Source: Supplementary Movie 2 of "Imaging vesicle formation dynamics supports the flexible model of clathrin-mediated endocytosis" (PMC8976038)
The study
The authors use STAR microscopy, a two-colour TIRF method, to follow clathrin and the axial position of the clathrin coat in living cells. Clathrin light chain A carries both EGFP and iRFP713. The 647 nm evanescent field reaches deeper than the 488 nm one, so the 647/488 ratio gives a height change (∆z), relative to the start of the recording.

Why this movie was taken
It is a control comparing STAR with epifluorescence, which sees deeper than TIRF (about 100–200 nm). It shows part of a living Cos-7 cell, presumably serum-starved and EGF-stimulated as in the other Cos-7 recordings. Top left, TIRF 488 (EGFP, cyan); bottom left, TIRF 647 (iRFP713, magenta); top right, epifluorescence 488 (grey); bottom right, curvature (∆z, fire colours; no colour scale visible). Insets enlarge the boxed area. Clock 0 to 291.25 s; the methods give one image set every 1.25 s, but the file has fewer frames than that implies. Scale bars 20 µm, inset 5 µm.

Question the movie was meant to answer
How does the behaviour of individual clathrin spots compare between TIRF, epifluorescence and the curvature channel over time?

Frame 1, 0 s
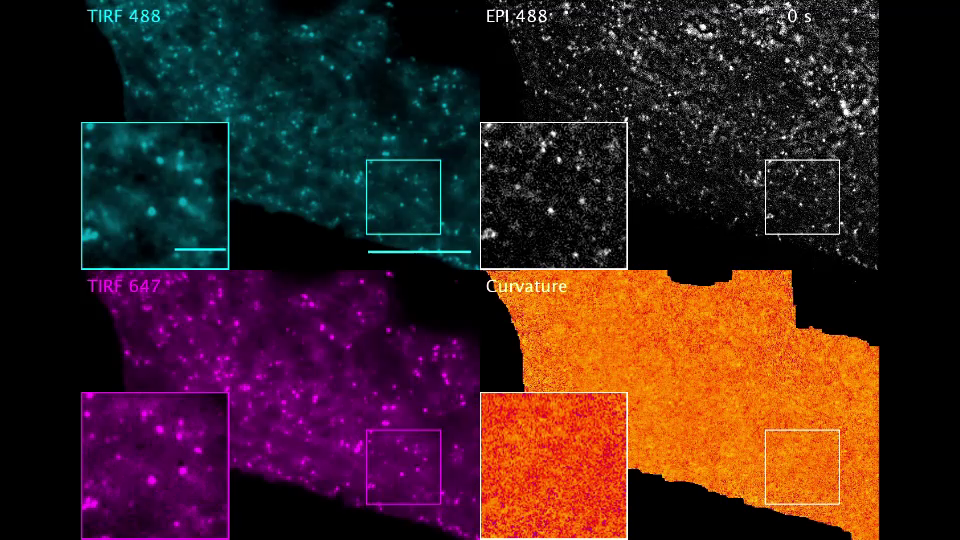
Clathrin is at work on the underside of this Cos-7 cell, where three-legged triskelia, recruited by adaptors such as AP2, polymerise into coats around cargo receptors, probably including EGF receptors if the cell was stimulated. In other work, a coat bends the membrane into a pit, dynamin cuts the vesicle free, and auxilin and Hsc70 strip the clathrin, typically within tens of seconds to a couple of minutes. Coats may curve as they grow or start flat and bend later. Here the 647/488 ratio should rise as clathrin moves inward, while epifluorescence tests whether a spot fading in TIRF has lost its clathrin or carried it deeper.

At time zero, many separate coats already occupy the adherent membrane, as matching spots in both TIRF channels, expected because the light chain carries both fluorophores. Their varied brightness suggests differing clathrin content, but one frame cannot give their ages. Epifluorescence adds larger clusters, probably clathrin on endosomes or the trans-Golgi, or groups of coats, and shows spots at the upper right where TIRF is dark, so the membrane there probably lies off the glass. The curvature map is nearly uniform because ∆z is referenced to the start; pits may already be curved.

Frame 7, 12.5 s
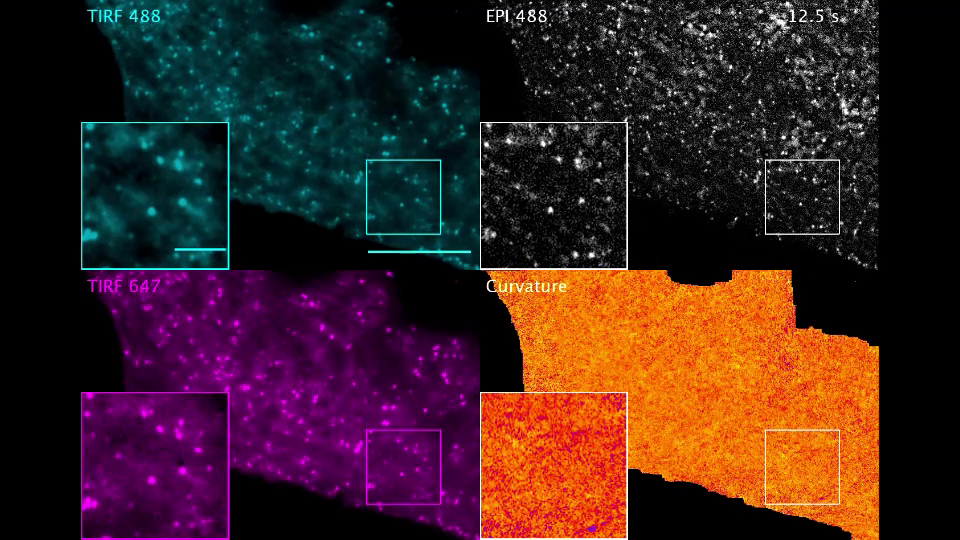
Most coats hold their place over these 12.5 s, as coats anchored by adaptors and cargo should. The main change at the glass is a patch in the upper left of the enlarged area: TIRF 488 and TIRF 647 both dim there from the first seconds, and a weak ∆z rise about 1 µm wide appears from about 7.5 s. No bright coat lies under it, so the membrane is probably beginning to lift, which would cost the shallower 488 field proportionally more light.

A clathrin structure in the upper right of the enlarged area brightens in epifluorescence between about 6 and 7.5 s, then looks broader and irregular. The coat there hardly changes in TIRF, so a clathrin-bearing endosome or cluster is probably passing just above it.

Lower down, a second spot appears beside an older coat by 12.5 s, in both TIRF channels as well as in epifluorescence. Clathrin is therefore probably assembling at the membrane there, although a carrier touching down would look similar. It shows no local ∆z rise.

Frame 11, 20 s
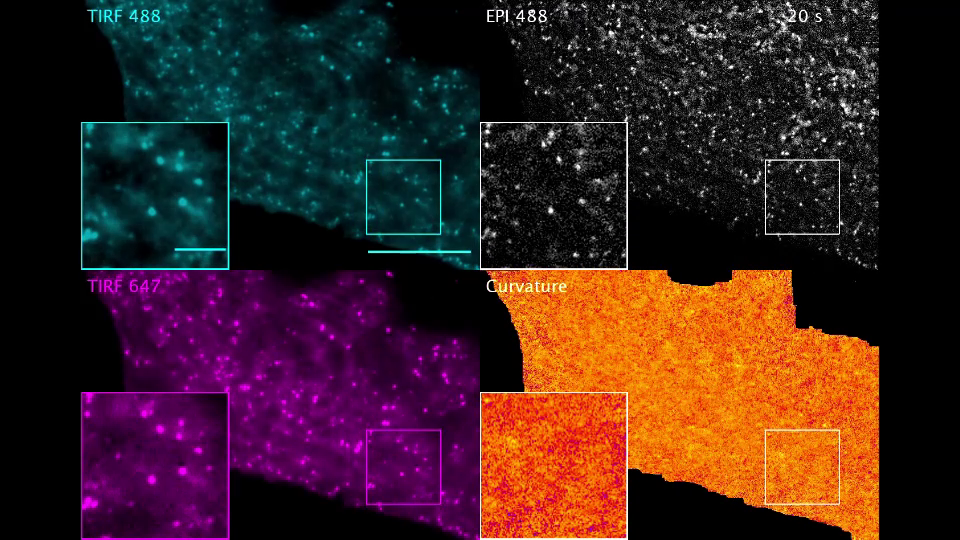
A newly formed coat is probably aborting while its neighbours carry on. The young spot lower in the enlarged area loses more than half of its signal between 13.75 and 16.25 s in both TIRF channels and in epifluorescence, and is only weak at 20 s. The older coat beside it stays bright. With clathrin falling in all channels together and no ∆z rise, disassembly at the membrane fits better than inward movement.

The lifting patch in the upper left grows to nearly 2 µm across by 20 s, and TIRF 488 there has dropped to a small fraction of its starting value while TIRF 647 keeps more than half. That is the pattern expected when the membrane moves away from the glass, and it is far wider than a single pit.

The irregular upper-right structure becomes smaller and dimmer in epifluorescence while the coat there persists in TIRF, which supports a mobile endosome passing over a stable coat. The other main coats have now lasted the full 20 s.

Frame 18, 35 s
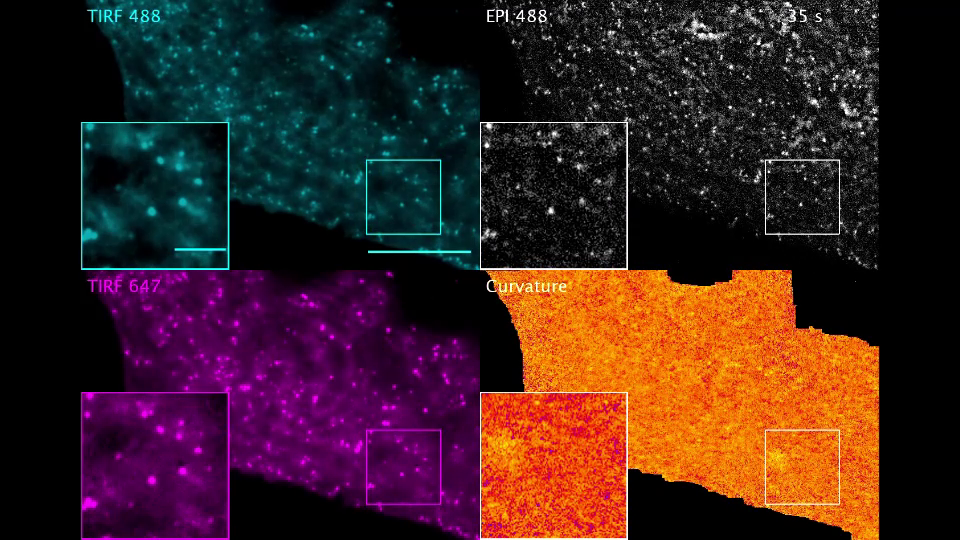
The patch of the cell's underside that is probably lifting spreads from about 2 to 3.6 µm across by 35 s, the widest so far. TIRF 488 there is almost gone and TIRF 647 has fallen by about half, with the ∆z rise filling the same region. A single pit is roughly twenty times narrower, so this is membrane lifting, or a deeper organelle pushing diffuse clathrin away from the membrane, rather than coat bending.

The first clear coat loss now happens at the glass. The older coat low in the enlarged area fades from about 26 s and is mostly gone by 35 s in both TIRF channels and epifluorescence, after its young neighbour disappeared by 25 s. No ∆z rise precedes either loss, so disassembly is likelier than internalisation, though a fast scission between images could be missed.

Deeper clathrin is more mobile: the upper-right clusters in epifluorescence rearrange into curved groups within seconds without a matching TIRF change. These are probably clathrin-bearing endosomes or trans-Golgi elements.

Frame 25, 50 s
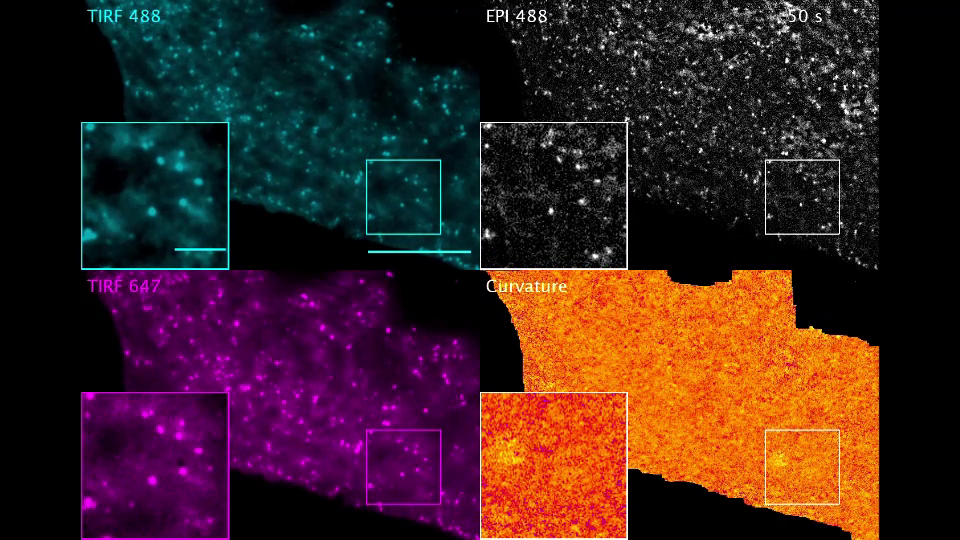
Small coats at the glass are being lost while the brightest ones stay. A small coat at the lower edge of the lifted patch fades in both TIRF channels and epifluorescence between about 40 and 50 s, and another to the right of the upper pair largely disappears from TIRF between about 35 and 44 s. Neither has a distinct point-like ∆z rise, so both are probably shedding clathrin, although the first may be carried up with the lifted membrane.

The lifted patch holds at about 3 µm across, with TIRF 488 still nearly absent.

At the lower right, two epifluorescence spots are bright by 50 s. One overlies a coat visible in TIRF 647, so it is probably at the membrane; the scale bar hides that place in TIRF 488. The other has no clear TIRF partner and may be a carrier.

Point-like ∆z rises now lie over the lower-left clathrin cluster and, more weakly, the upper-right central coat, and they have lasted well over 10 s. Their clathrin stays, so inward bending is possible but not internalisation.

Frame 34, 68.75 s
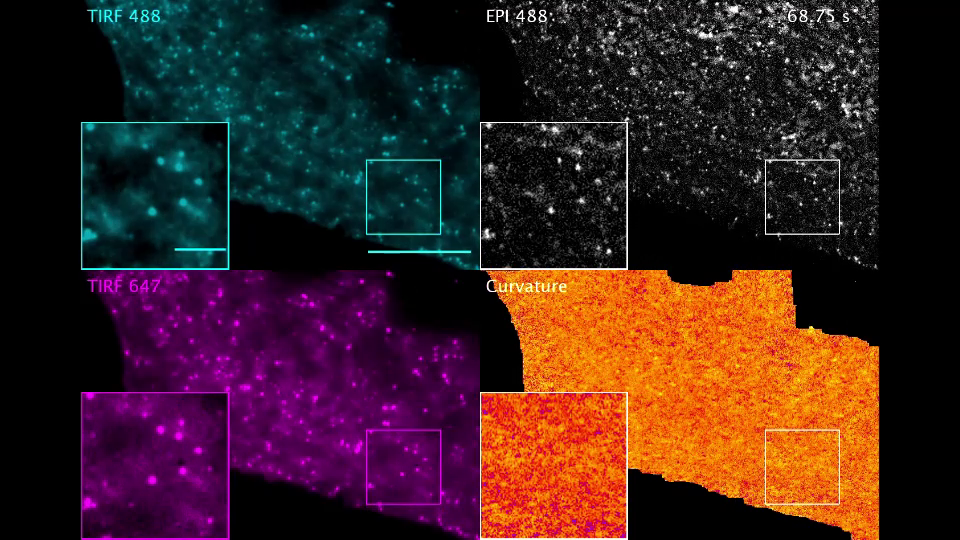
The lifted patch of cell underside is settling back toward the glass. Its ∆z rise shrinks from about 3 to 2 µm by 68.75 s and becomes patchy, but it is still faintly present and TIRF has only begun to recover, so the lift has lasted about a minute. The small coat at its edge has not returned. A pit pinching off could not explain so wide and slow a change.

At the lower right, one spot is bright in epifluorescence from 62.5 s, and TIRF 647 brightens there at the same time. A coat is therefore probably growing on the membrane, rather than an endosome passing above it.

Point-like ∆z rises now sit over the left coat of the upper pair, the upper-right central coat and the lower-left cluster. The lower-left central coat, similarly bright, shows none, so bleaching across the whole cell cannot explain them. Some long-lived coats may be curving inward without leaving, though a carrier just above a coat would also raise the ratio.

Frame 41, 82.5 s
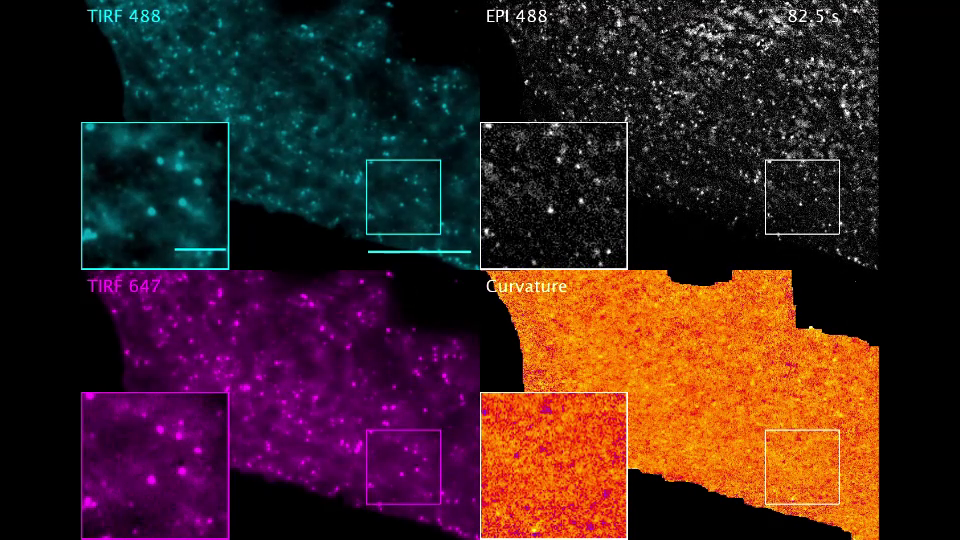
Coats at the glass are assembling and disassembling side by side. A small coat near the right edge of the enlarged area fades steadily in TIRF, to about half or less of its strength at 68.75 s, with weaker loss in epifluorescence and no ∆z rise, as expected if it is losing clathrin in place. In the upper right corner, a faint coat has been growing slowly in both TIRF channels and is now distinct.

The lower-right spot stays in place in epifluorescence and remains bright in TIRF 647, so it behaves as an adherent coat.

The left coat of the upper pair keeps its place and brightness in TIRF, and the point-like ∆z rise over it persists through the interval. Clathrin there may be shifting inward as the coat curves. The brightest coats are at the display ceiling in TIRF, so modest changes in their clathrin content would not show.

The formerly lifted patch refills slowly with TIRF signal, so that membrane is probably still settling.

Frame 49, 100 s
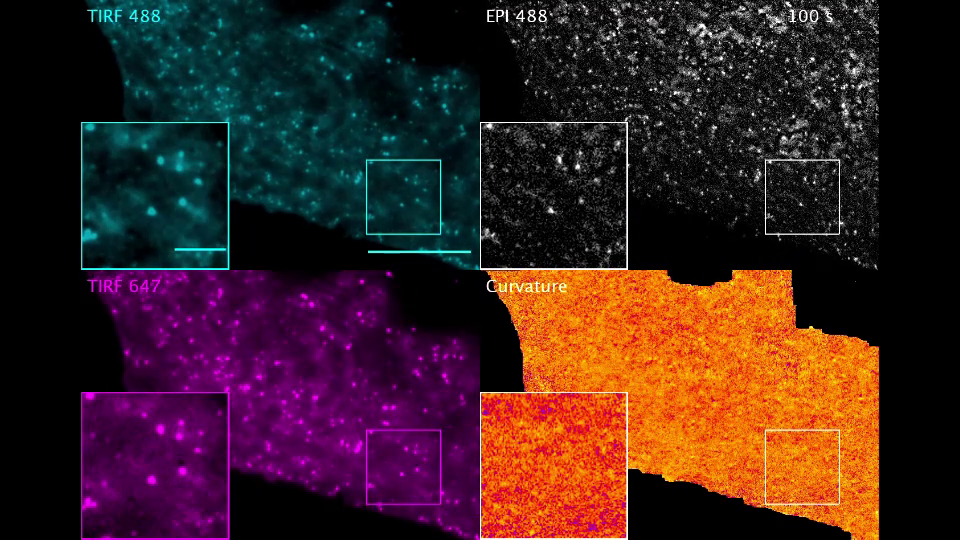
Some membrane sites are being used again, as a small coat rebuilds to the right of the upper pair. That spot was almost empty in TIRF at 68.75 s, then strengthens in both TIRF channels from about 82 s and is clear by 100 s, with epifluorescence rising too. In other work, repeated assembly at one place, a hot spot, was seen on the adherent surface of several cell types, including COS cells (PMC2731173).

Other coats are ending. The small one near the right edge is gone from TIRF by 100 s, and another low in the left half of the enlarged area drops to background at about the same time, in TIRF and then in epifluorescence. Neither shows a new ∆z rise first, so disassembly is likelier than internalisation.

The left coat of the upper pair persists with its ∆z rise, as do the central coats. The lower-right coat weakens in TIRF 647 and in epifluorescence but does not vanish. Above the enlarged area, curved epifluorescence clusters keep rearranging without matching TIRF changes, consistent with endosomal or trans-Golgi clathrin.

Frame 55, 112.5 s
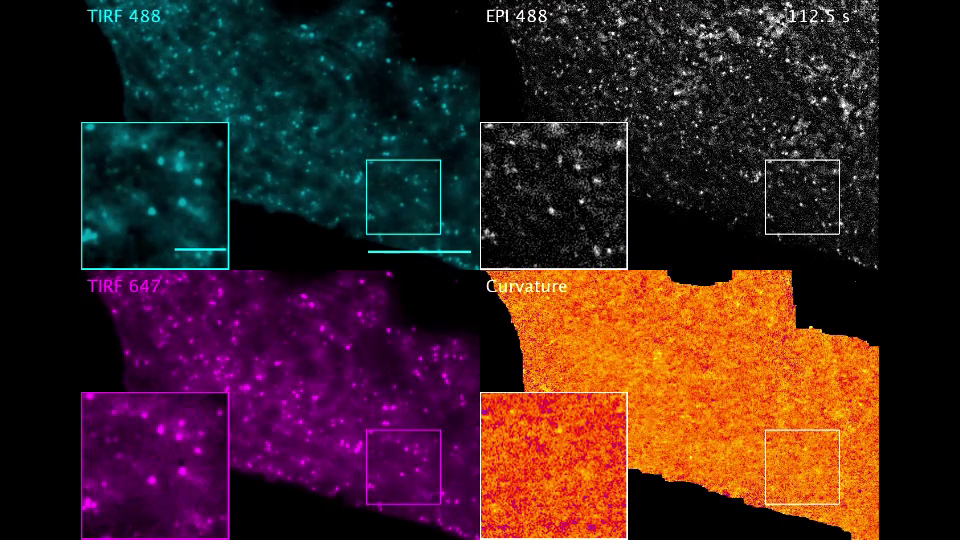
A coat is still growing on the membrane in the upper right corner of the enlarged area. It was at background near 31 s and has climbed gradually in both TIRF channels, with epifluorescence bright by about 106 s, so it is an adherent coat assembling over more than a minute rather than an endosome arriving above. Its ∆z does not rise while it gains clathrin, as a coat that stays flat against the glass would behave.

Another coat at the lower right edge also strengthens in TIRF 647 and epifluorescence.

The left coat of the upper pair dims in epifluorescence by 112.5 s but keeps its TIRF signal, and its ∆z rise strengthens. If it were leaving, TIRF 488 should fall; it does not, so the coat is still attached, perhaps more curved. The cause of the epifluorescence dip is unclear. Its right-hand neighbours persist, the upper one with a ∆z rise of its own. The central coats remain, the upper-right one with its ∆z rise.

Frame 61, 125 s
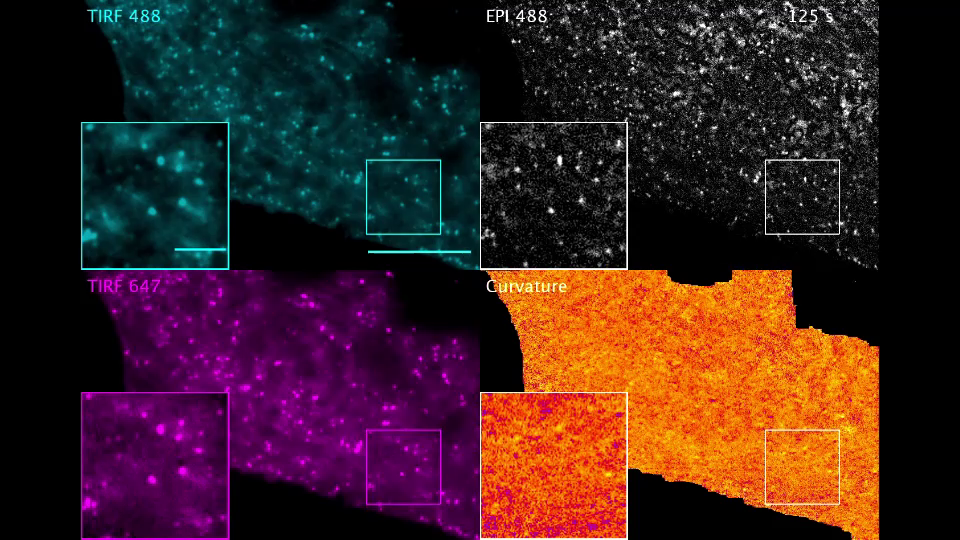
The left coat of the upper pair gains clathrin signal on its inner side while staying on the membrane. Its epifluorescence nearly doubles between 112.5 and 125 s and becomes elongated, its TIRF spots hardly change, and the ∆z rise over it is now the strongest so far, after lasting for more than a minute. Inward growth or curving of the coat could produce this, and so could a carrier docked just above it; the movie cannot separate them.

Its lower right-hand neighbour does the opposite in epifluorescence, fading by about a third, with only a small TIRF change, while a ∆z rise begins over it.

The coat in the upper right corner reaches its brightest in both TIRF channels near 125 s, with ∆z below the starting level. That suits clathrin accumulating close to the glass.

Dark-end ∆z patches are common along the lower margin of the enlarged area. The average there has been below the rest since about 85 s, so the membrane may sit slightly closer to the glass, though a gradient in illumination or bleaching could contribute.

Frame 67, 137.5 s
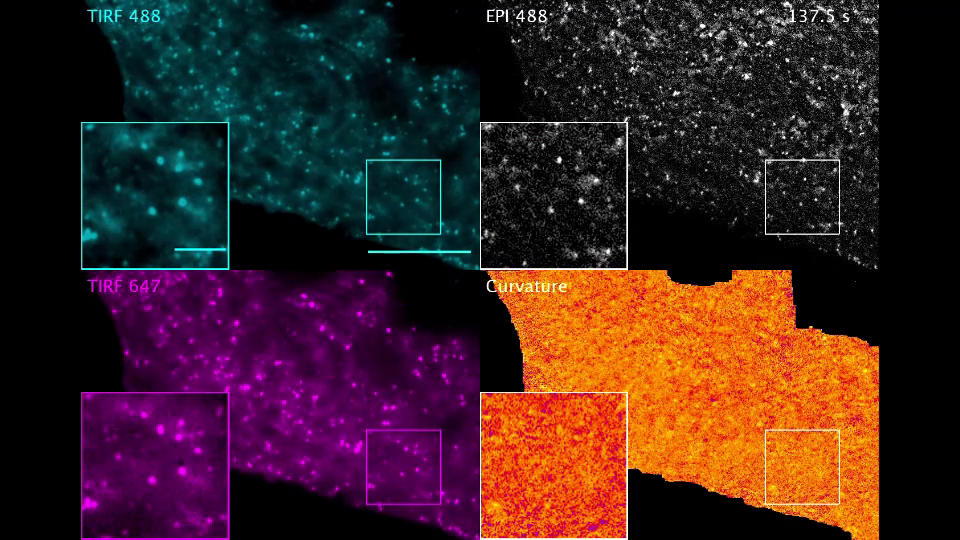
The extra clathrin signal at the left coat of the upper pair remains. Its epifluorescence spot becomes more compact by about 131 s but is still much brighter at 137.5 s than at 112.5 s, and the ∆z rise over it persists with TIRF steady. A brief passing carrier therefore fits less well than a coat that has curved inward, or a carrier that has stayed attached.

The coat in the upper right corner, by contrast, has begun to lose clathrin: both TIRF channels drop by roughly a third from their peak and epifluorescence also declines.

Low in the enlarged area, a coat is rebuilding where one was lost at about 26 to 35 s. It has gained slowly in both TIRF channels and becomes conspicuous in epifluorescence near 131 s, another sign that sites are reused.

The lower right-hand neighbour of the left coat is dim in epifluorescence, holds in TIRF and keeps its ∆z rise. The dark-end ∆z patches along the lower margin flicker individually, but their average stays low, so they are not only noise. The central coats persist.

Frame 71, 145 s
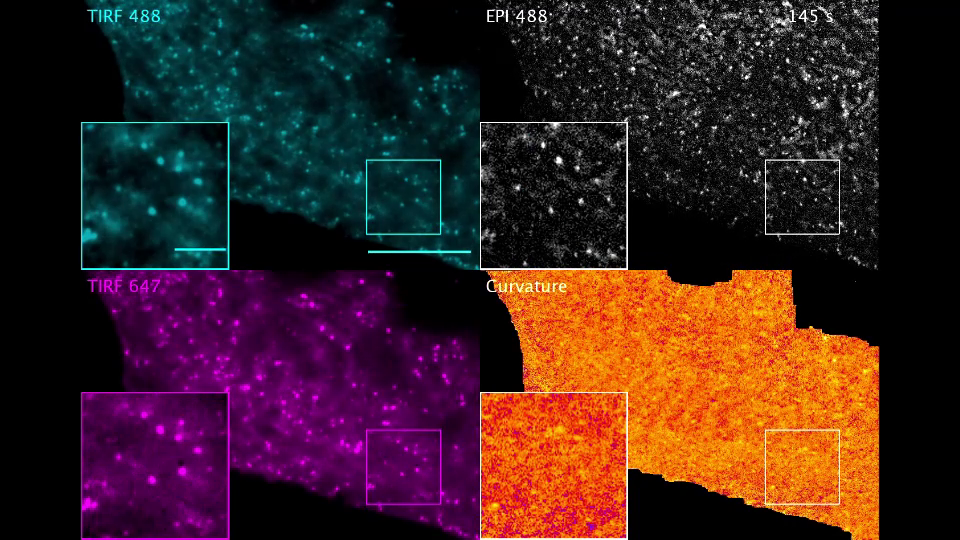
The left coat of the upper pair stays on the membrane with its clathrin displaced inward or topped up from above. Its ∆z rise persists through the interval, its epifluorescence dips near 141 s and recovers by 143.75 s, and TIRF hardly changes. A rise this long-lived over one coat is unlikely to be noise.

Just up and to the left, another coat brightens in epifluorescence by 141.25 s and has also been gaining in both TIRF channels, so it is probably adding clathrin at the membrane.

At the edge of the region that lifted earlier, a coat has reassembled at the place where one was lost by about 50 s and is now as bright as before in TIRF and epifluorescence. The site evidently survived the lifting, or its adaptors gathered there again.

The structure in the upper right corner weakens in epifluorescence from about 141 s, and TIRF 488 has also fallen, so this adherent coat is losing clathrin rather than merely leaving focus. The central coats hold, now for about 145 s.

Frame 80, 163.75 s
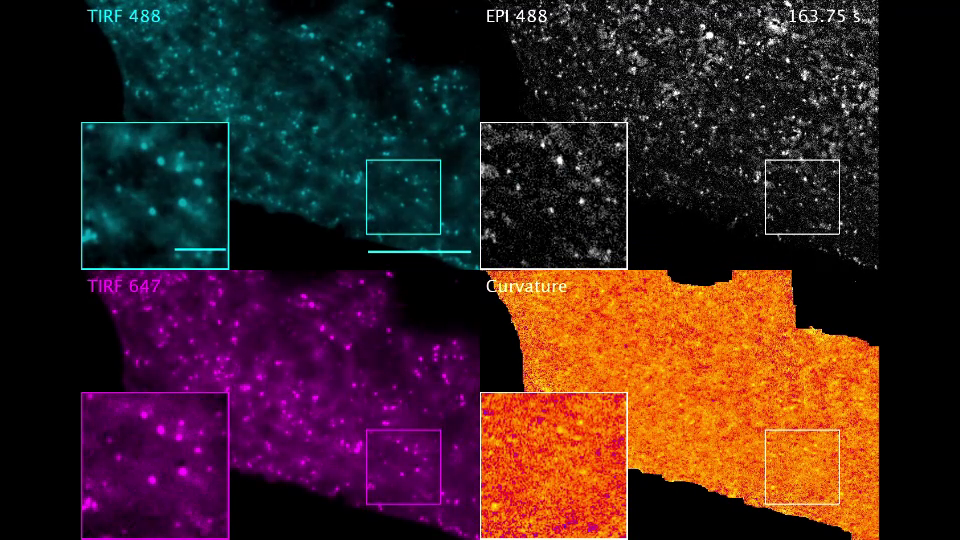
One coat empties abruptly while others strengthen. At the lower right edge of the enlarged area, a coat that had built up since about 80 s loses most of its signal within about 10 s, by 150 s, in TIRF 647 and epifluorescence together, with a smaller drop in TIRF 488. No ∆z rise precedes it. Uncoating after internalisation can be this fast in other work (PMC2731173), but rapid disassembly at the membrane would look the same.

Near the top of the field, a round structure brightens in epifluorescence by 157.5 s and stays bright. It lies exactly over a bright adherent coat that has been in TIRF since the start, and a point-like ∆z rise has been building there since about 100 s. Clathrin is probably extending inward at this coat, or a carrier is docked above it.

The structure in the upper right corner remains in both TIRF channels, weaker than at its peak. The left coat of the upper pair, its right-hand neighbours, the upper-right central coat and the lower-left cluster all keep ∆z rises without losing clathrin.

